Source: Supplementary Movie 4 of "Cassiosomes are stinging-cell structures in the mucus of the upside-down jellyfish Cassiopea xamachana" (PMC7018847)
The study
The authors examine what is in the mucus released by laboratory-reared medusae, including small cell masses they call cassiosomes, and test whether the mucus or the isolated cell masses affect small prey. In the dish assays, Artemia (brine shrimp) nauplii are exposed to isolated cassiosomes, to mucus with the cassiosomes removed by hand, or to filtered artificial seawater.

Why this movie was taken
It is the filtered artificial seawater condition, the control for the dish assays. One-day-old Artemia nauplii are exposed to the water in a petri dish; neither cassiosomes nor mucus is part of this condition. It is a single light-microscope view in natural colour, with no stain or fluorescent marker. The grid lines, fine scratches and small specks in view are not explained in the paper. No clock or scale bar is visible in the supplied frames, and frame interval, playback speed and grid spacing are not stated.

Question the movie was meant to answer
How do brine shrimp nauplii behave over the recording in filtered artificial seawater alone?

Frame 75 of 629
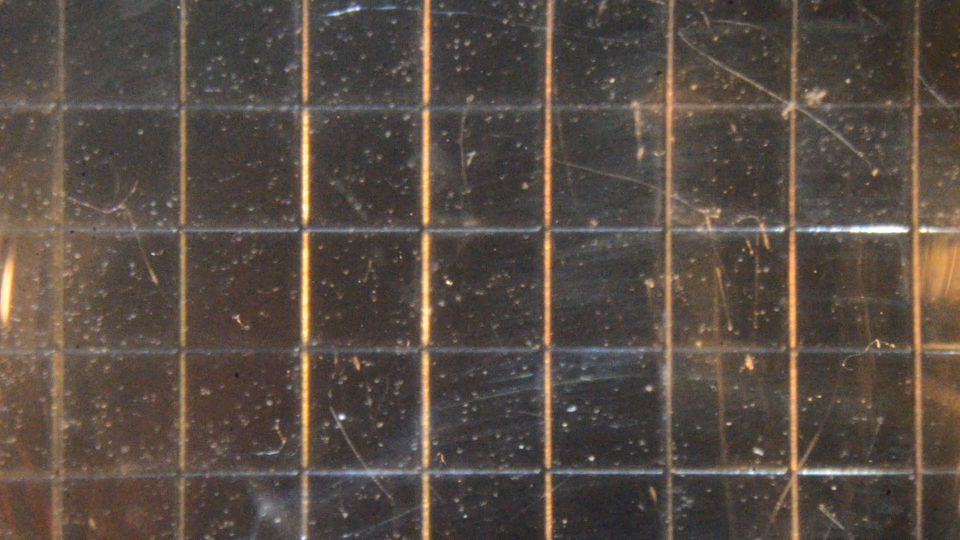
The system is a dish labelled as the artificial seawater control, and it doesn't yet hold any larva I can identify. One-day-old Artemia nauplii are the animals to be tested. From other work, a nauplius at this age is a simple swimming larva: a yolk-tinted body with a single median eye and three pairs of head appendages. The large second antennae do most of the rowing. At this size viscosity dominates, so a larva stops almost as soon as its antennae stop, and continued travel is a direct readout of working muscle and nerve. Cassiopea belongs to the stinging cnidarians, so the companion assays ask whether its cassiosomes or mucus disrupt that swimming. This dish asks what the larvae do without either, including whether handling or confinement alone slows them.

At this moment, no body shows a yolk-filled trunk with paired appendages. The thin, warm-toned, angular or forked shapes, such as the one just below the centre, are probably fibres or marks, and the many pale specks are unidentified and shouldn't be counted as animals. Displacement against the fixed grid, particularly jerky, self-driven movement, would identify living larvae and set the control baseline.

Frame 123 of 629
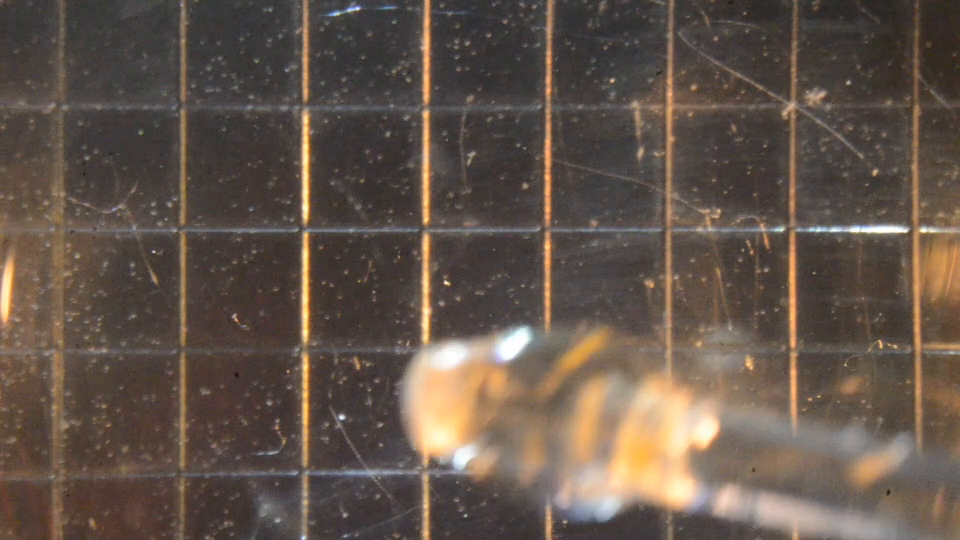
No swimming larva can be identified yet, and the dish has probably not received its nauplii. The specks and forked shapes hold their places against the grid until a blunt, transparent tool, probably a pipette, comes in over the dish and hides part of the field. Healthy day-old nauplii are known to row almost continuously, so such stillness fits marks or debris better than active larvae. The forked shape below the centre never shifts or flexes before it is covered, as expected of a fibre or mark.

The tool may be bringing the larvae, but no animals can be resolved inside it and no release is visible. If it does deliver them, the first movement will mix passive drift in the expelled water with swimming. Rowing would show as jerky, independent paths that continue after the flow dies away, and the control baseline should be judged from those.

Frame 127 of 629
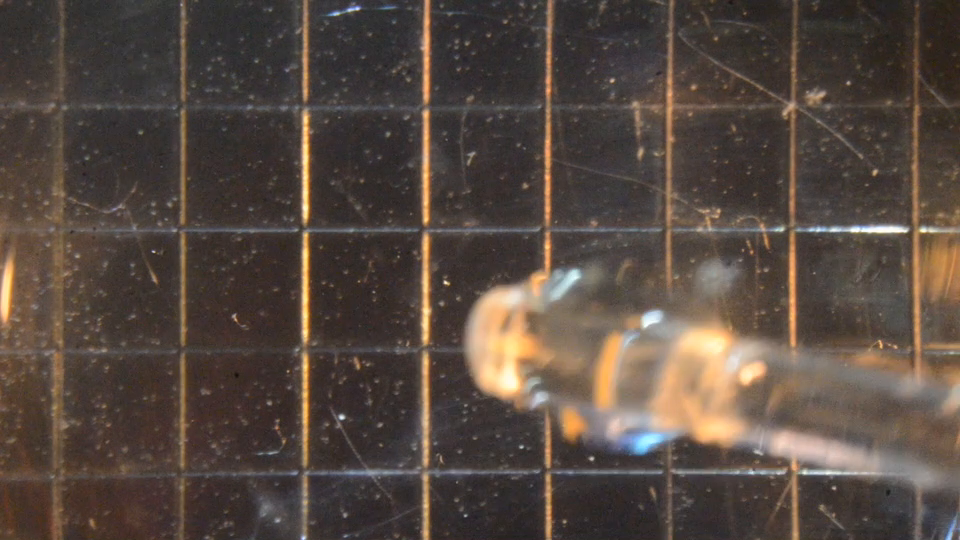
The dish still shows no identifiable nauplius and no larval swimming, so the control baseline hasn't started. The only clear movement is the tool, which draws back partway along its own shaft while its tip stays over the dish. The ground it uncovers holds no new body that drifts away or rows off.

The specks beside the tip keep their places against the grid, so no current is carrying them. Either little or no water has been expelled here, or the specks are stuck to the dish or are surface marks, in which case they couldn't reveal a flow. The warm bands inside the tool change shape as it shifts, which fits light refracted through a curved wall, so they shouldn't be read as yolk-tinted larvae. Delivery of the nauplii remains a guess. The interval is also too short to say anything about their activity, since larvae could still be hidden behind the tool.

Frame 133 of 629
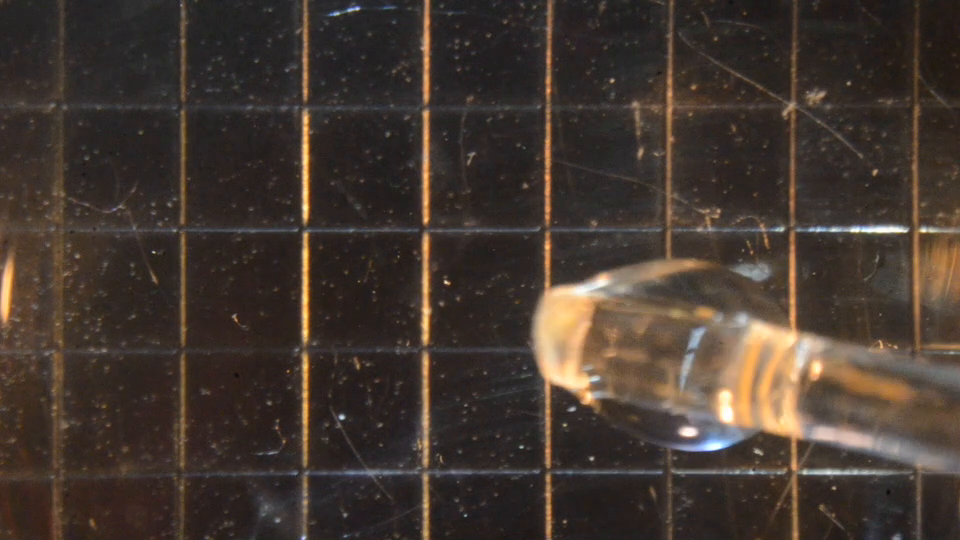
The dish still shows no rowing nauplius, so the behavioural baseline hasn't begun. The transfer, if this is one, appears to be at the stage of a rounded, clear drop clinging around the pipette tip. Its outline sharpens as the tool draws back, but its width hardly changes, so the drop was probably already there and is coming into focus. I can't say it is filling.

A drop with a free surface would mean the tip is in air, held by surface tension. That offers another reason the specks beside it stay put: whatever water has left the tip may not have joined the dish, though an air bubble on a submerged tip isn't excluded. Any larvae in the drop would be confined there, able to row but not disperse. The small warm marks inside can't be separated from refracted light, and no eye or antennae can be made out. The ground the tool uncovers again holds no moving animal.

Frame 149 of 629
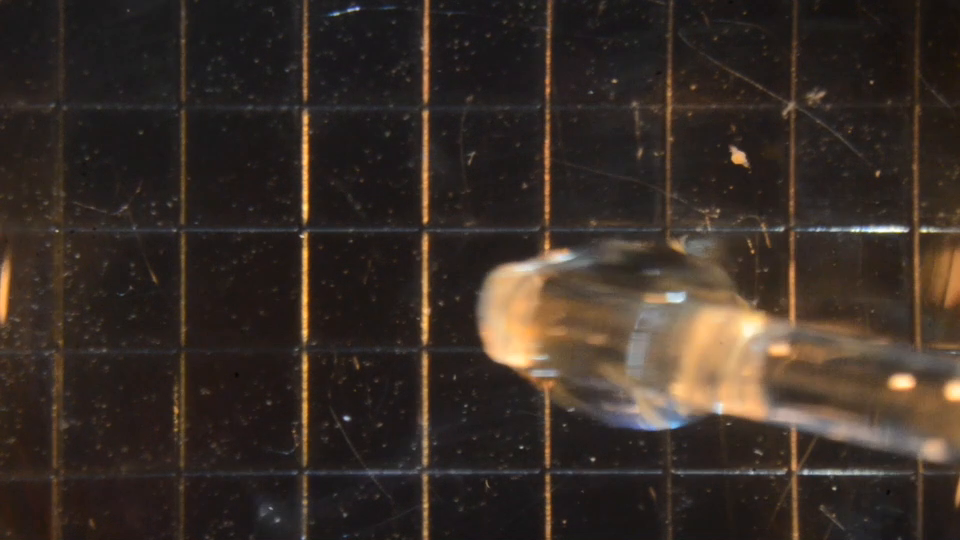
The first credible nauplius is now in the dish, so delivery has probably begun. A compact, yolk-tinted body with paler projections, probably the antennae, appears beside the pipette, over ground that held no such body before. As it emerges the grid lines broaden and double, and the bulge around the tip flattens and then rounds out again. That fits the hanging drop touching the dish water, rippling the surface and losing a little of its load before the pipette lifts away with a new drop clinging.

The larva then moves steadily away from the tip while its outline shifts from long and pointed to rounder, so it is turning or rowing. At its scale a body stops soon after its own stroke, but it is also carried by any flow, so this could be swimming, drift or both. The specks hold still through the disturbance, which suits marks or stuck debris. Warm patches inside the drop are probably more larvae, though refraction remains possible. Travel after the water settles will be the fairer test of activity.

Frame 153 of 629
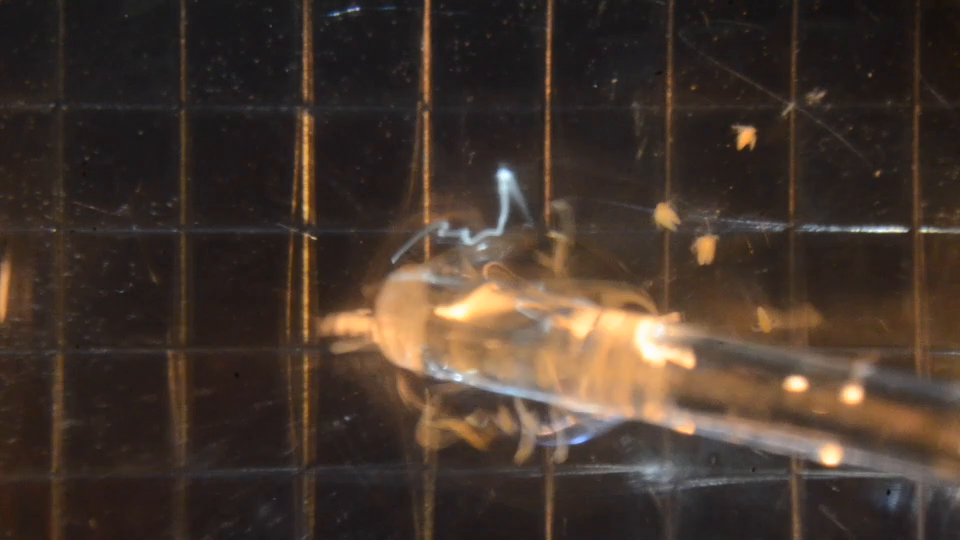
The nauplii are now being delivered as a group, and flow rather than rowing dominates the crowd around the pipette. Three more yolk-tinted bodies with pale projections, probably antennae, first appear beside the tip. Then the tip pushes forward, its bulge collapses into a slimmer outline, and curved, smeared warm shapes surround it. These are probably larvae swept by expelled water, though refraction may add some of them. The collapse fits the clinging drop merging with the dish water.

The larvae farther out stay sharply outlined while the grid lines double and smear. The first has turned and looks forked, as if its antennae are spread, but has travelled only a little. Turning in the flow could explain this as well as a stroke could. The jagged bright line is probably light on the disturbed surface, since no mucus was added.

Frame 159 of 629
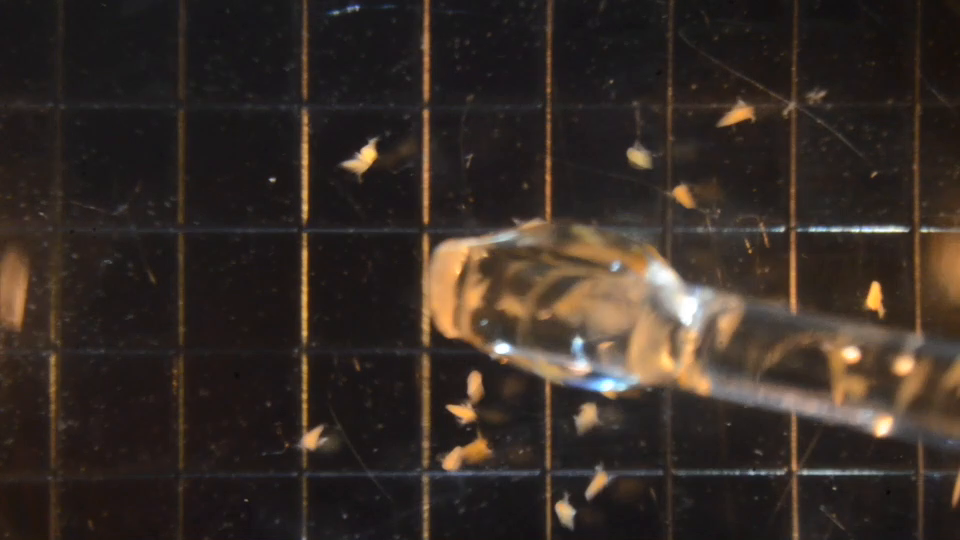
About a dozen nauplii are now free in the dish, and the expelled jet that scattered them is giving way to slower, less uniform movement. The smeared shapes around the pipette resolve into yolk-tinted, tapering bodies with pale projections, probably antennae, which confirms that many were larvae swept by the flow. They spread to both sides of the tip very quickly, then move only short distances.

As the grid lines sharpen, the larvae below the tip rearrange and turn individually, while one farther from the group edges outward. Independent turning is what rowing would produce, so these are probably live, active animals. Residual flow could still contribute, since two neighbours on the other side shift in nearly the same direction. The baseline therefore isn't clean yet.

The bulge around the tip returns as the pipette draws back, probably because lifting it out of the dish leaves a new drop of water clinging to it. Warm shapes inside may be undelivered larvae or refraction.

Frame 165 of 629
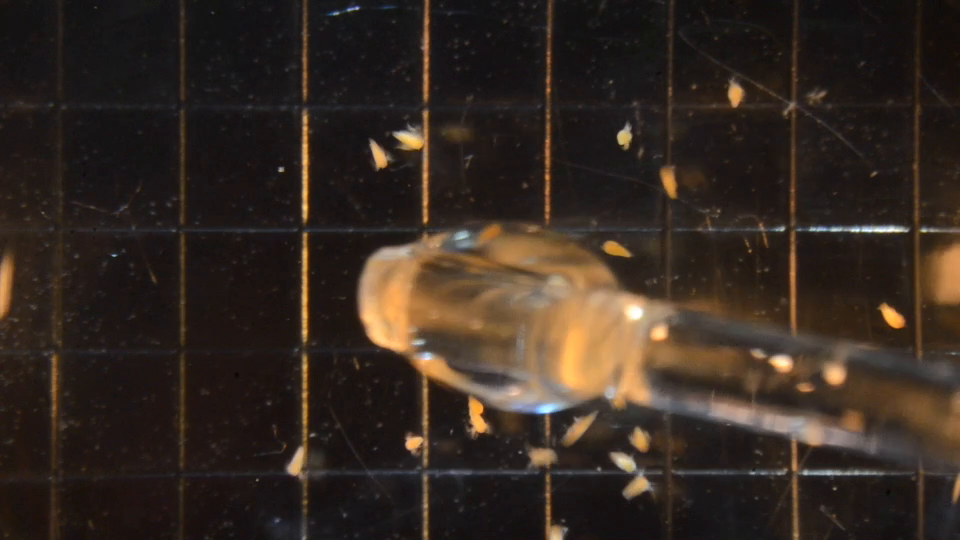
The nauplii now behave more like independent swimmers than a drifting cloud. The grid lines stay sharp, so the surface has calmed, yet neighbours take different courses. A compact, forked-looking body ahead of the tip separates into two larvae that shift back as the pipette advances past them. Larvae on that side of the shaft edge away, and one farther along it heads the opposite way. Many also turn, with pale fringes at the broader end that are probably the antennae. Rowing best explains this mix, though the moving tip still stirs the larvae beside it.

More larvae emerge along the tip's underside and then spread outward, bringing the visible group to more than fifteen. They may be newly released or simply uncovered. The dim, blurred twins beside some larvae are probably reflections or shadows, so they shouldn't be counted.

No larva has clearly stopped, so handling hasn't visibly immobilised them, but sustained swimming remains to be tested once the pipette leaves.

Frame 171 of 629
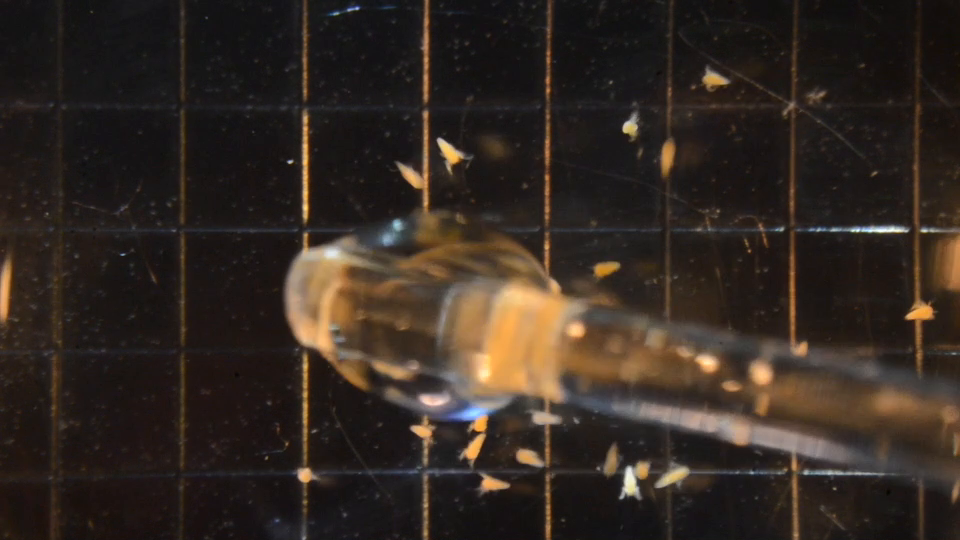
The nauplii are now travelling under their own power on mixed courses, and the control dish is starting to show ordinary rowing. The surface stays calm, so the first expelled jet can hardly explain what follows. Two larvae above the shaft move back past the advancing pipette, yet the gap between them widens. Below it, two larvae travel toward the tip while a close neighbour heads the other way. Another larva there mostly turns on the spot, ending with pale paired projections splayed, probably its second antennae caught within a stroke.

Most larvae cover only about a body length, and some less. That fits small, stroke-by-stroke advances with frequent turning, though individual beats can't be resolved. Flow from the moving pipette probably still adds to travel beside it, but larvae farther away also reorient and shift.

One paler larva emerges under the shaft, perhaps simply uncovered, and another leaves at the edge of view, so a falling count wouldn't by itself mean loss. No nauplius visibly becomes immobile.

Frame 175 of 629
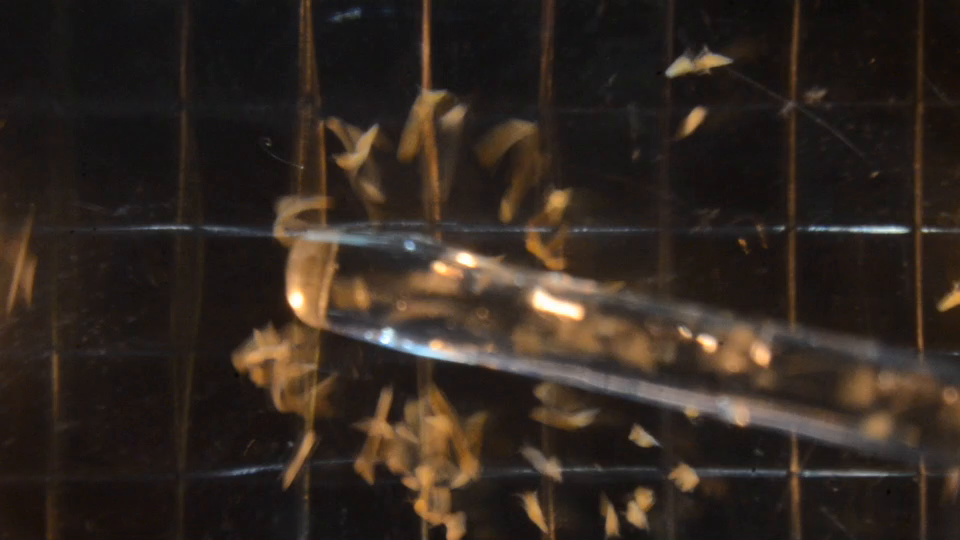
A second, larger pulse of water now carries the nauplii, so flow again masks the rowing that had begun to show. The bulge around the pipette first ripples, then collapses into a slim tip, as it did at the first delivery, probably because the clinging water joins the dish. Curved, smeared yolk-tinted shapes then fan out on both sides of the tip and cluster below it. These are probably newly expelled larvae mixed with earlier ones. Their streaks and the doubled grid lines fit fast flow under a disturbed surface, and smearing may show one larva as several, so I can't count them.

Larvae farther away keep sharp, tapering outlines, but several shift outward from the pipette, which suggests the pulse reaches them too. Two come to lie side by side, probably by chance as they drift and row. Warm clumps along the shaft may be larvae still inside. The swimming baseline must wait again for the water to settle.

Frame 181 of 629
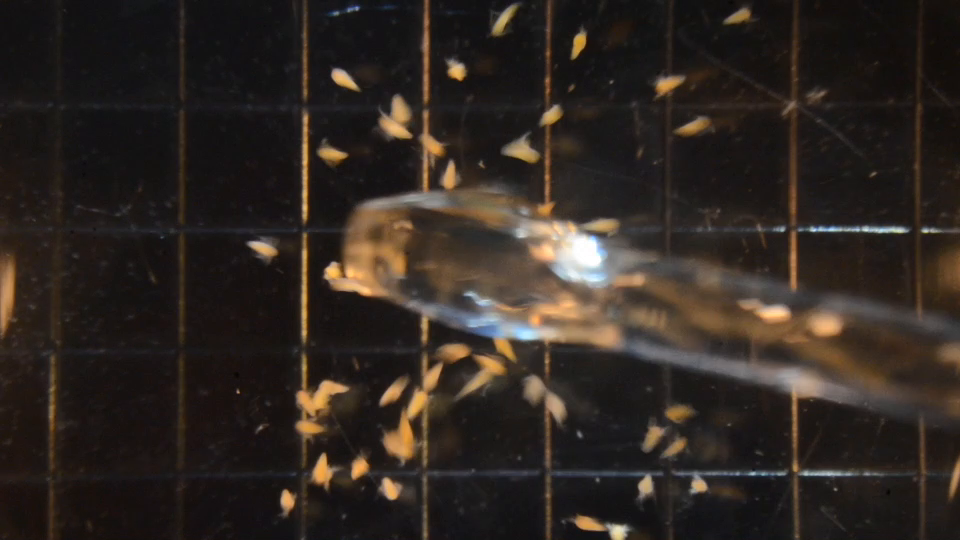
The nauplii from the second pulse are leaving its jet, so discrete larvae replace the swept crowd. Curved streaks beside the tip resolve into tapering, yolk-tinted bodies as the grid lines sharpen, so the streaks were larvae bent out of shape by a disturbed surface and motion. I count about forty, more than double the earlier group, so the second release was real. Pale, splayed antennae at the broader end are now clear on several.

Flow hasn't gone. As the pipette draws back, several larvae above and ahead of its tip shift the way it retreats, probably drawn along in its wake, while several farther below hold nearly still. Others turn or separate from neighbours, which suggests rowing, but short, flow-mixed steps can't prove it.

Body-shaped warm forms inside the tube strengthen the case for undelivered larvae, and two sit at the tip's rim, perhaps leaving.

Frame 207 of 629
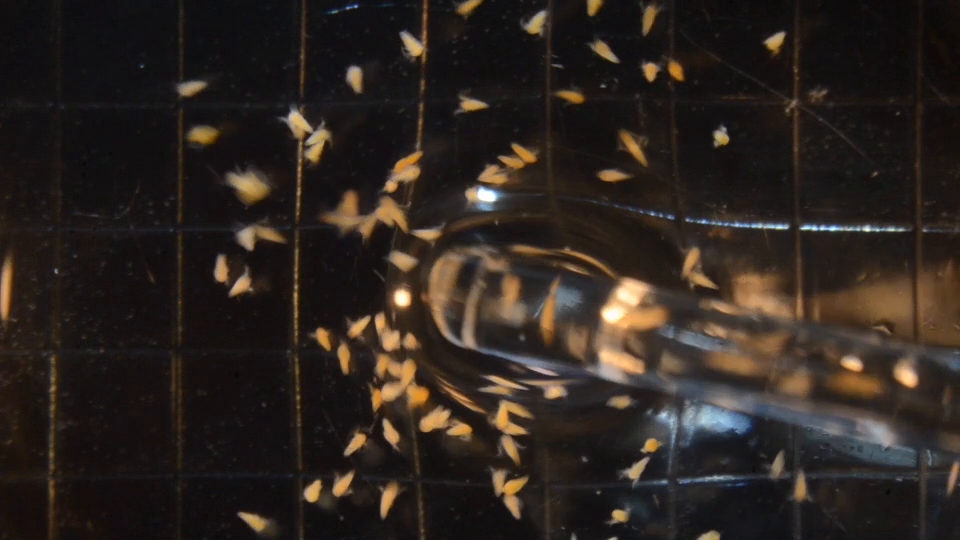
A third transfer now adds nauplii, bringing the visible group to roughly sixty and again mixing passive carriage with rowing. Before it, the bulge around the lifted tip sharpens and swells while fewer larvae show around it, some probably hidden behind it. A lone larva ahead of the tip edges toward it and then partly back, which suggests rowing.

The bulge then collapses to a slim tip, and smeared, yolk-tinted bodies abruptly ring it. The bending of the grid lines around the tip fits a meniscus, so the pipette is probably dipped in the dish water and the clinging drop has merged with it.

The larvae soon regain tapering outlines and splayed antennae, and several spread beyond the tip at mixed angles as the jet fades. Their crowding along the meniscus may be partly refraction, so it isn't evidence of attraction. No larva is clearly immobilised, but the clean baseline still waits.

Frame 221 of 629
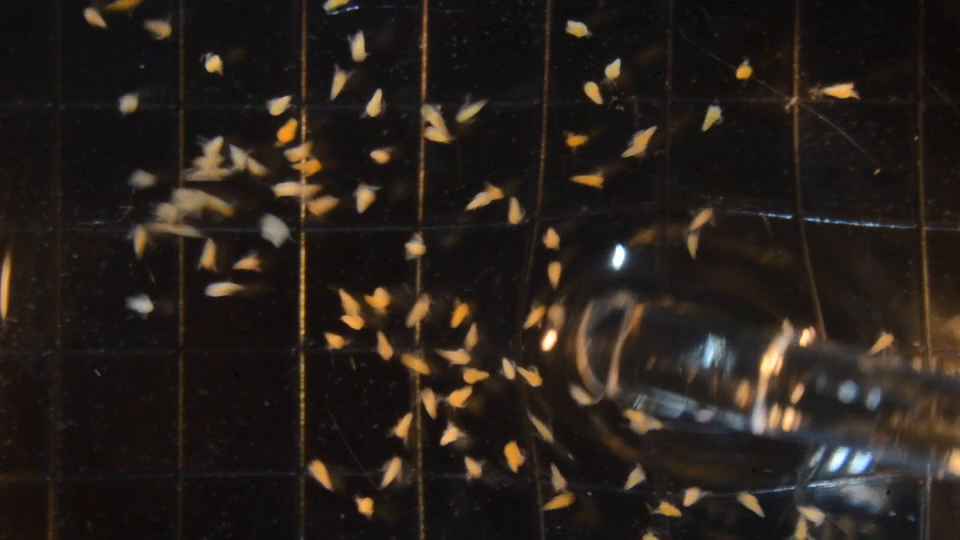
The third delivery is now emptying the pipette, and the nauplii are carried two ways at once: by its jet and by its retreat. Warm bodies inside the tip thin out until few remain, while the visible group grows to more than seventy, so those bodies were mostly undelivered larvae. A band of nauplii travels away from the opening even as the tip draws back. Their streaked outlines, lingering at the far end, fit fast carriage in the jet, though their softness may also mean a different depth.

Larvae nearer the tip instead spread toward the retreating pipette, probably drawn by its wake and the attached meniscus, where the grid lines still bend. The crowd along its rim loosens, which supports refraction and crowding over attraction.

Beyond these flows, larvae above the shaft turn and take differing short courses, probably rowing. None is clearly immobilised, but the tool still stirs the water.

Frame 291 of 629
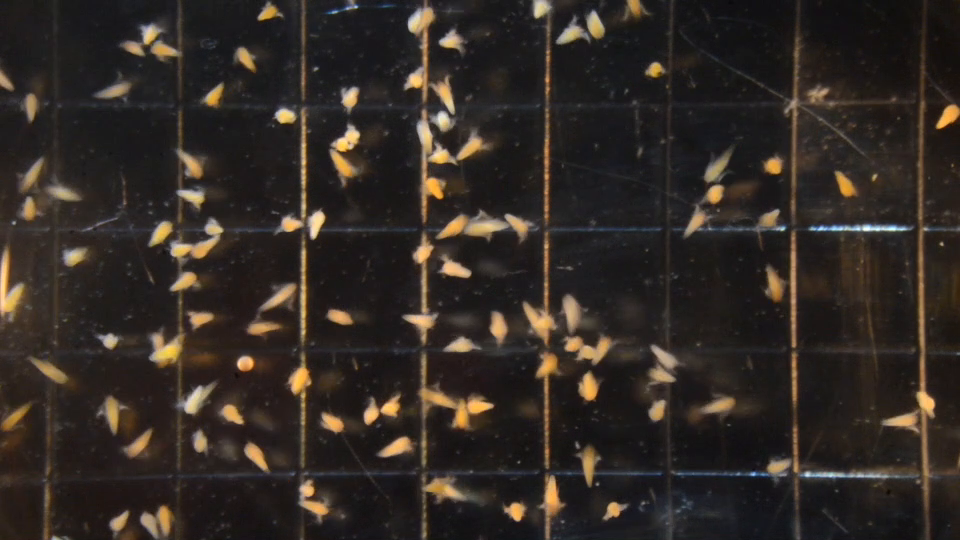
The delivery phase appears to be over, and the nauplii are now dispersed in calm water where rowing can show. Three more pulses come first. Two jets sweep larvae into long streaks ahead of the tip, the second as the pipette lifts clear and the bent grid lines straighten, confirming that the meniscus bent them. The pipette then returns with larva-like bodies in a clinging drop, and curved smears ring the tip as that drop merges with the dish. Soft-edged larvae lie near that spot after it leaves.

Roughly a hundred nauplii now occupy most of the field, including the area the pipette vacated. The dense band ahead of the jet has broken up, and neighbours point in differing directions, many with splayed antennae. Without the tool, larvae turn and shift on different courses, which rowing explains better than a shared current, though residual flow may persist.

One smooth, round body without limbs, about half a larva's length across, drifts some three body lengths and then comes nearly to rest. It is possibly an unhatched cyst, so it shouldn't be scored as an immobilised larva. Because it drifts it is loose, and its slowing suggests that the delivery flow is dying away. The clean baseline can probably start here.

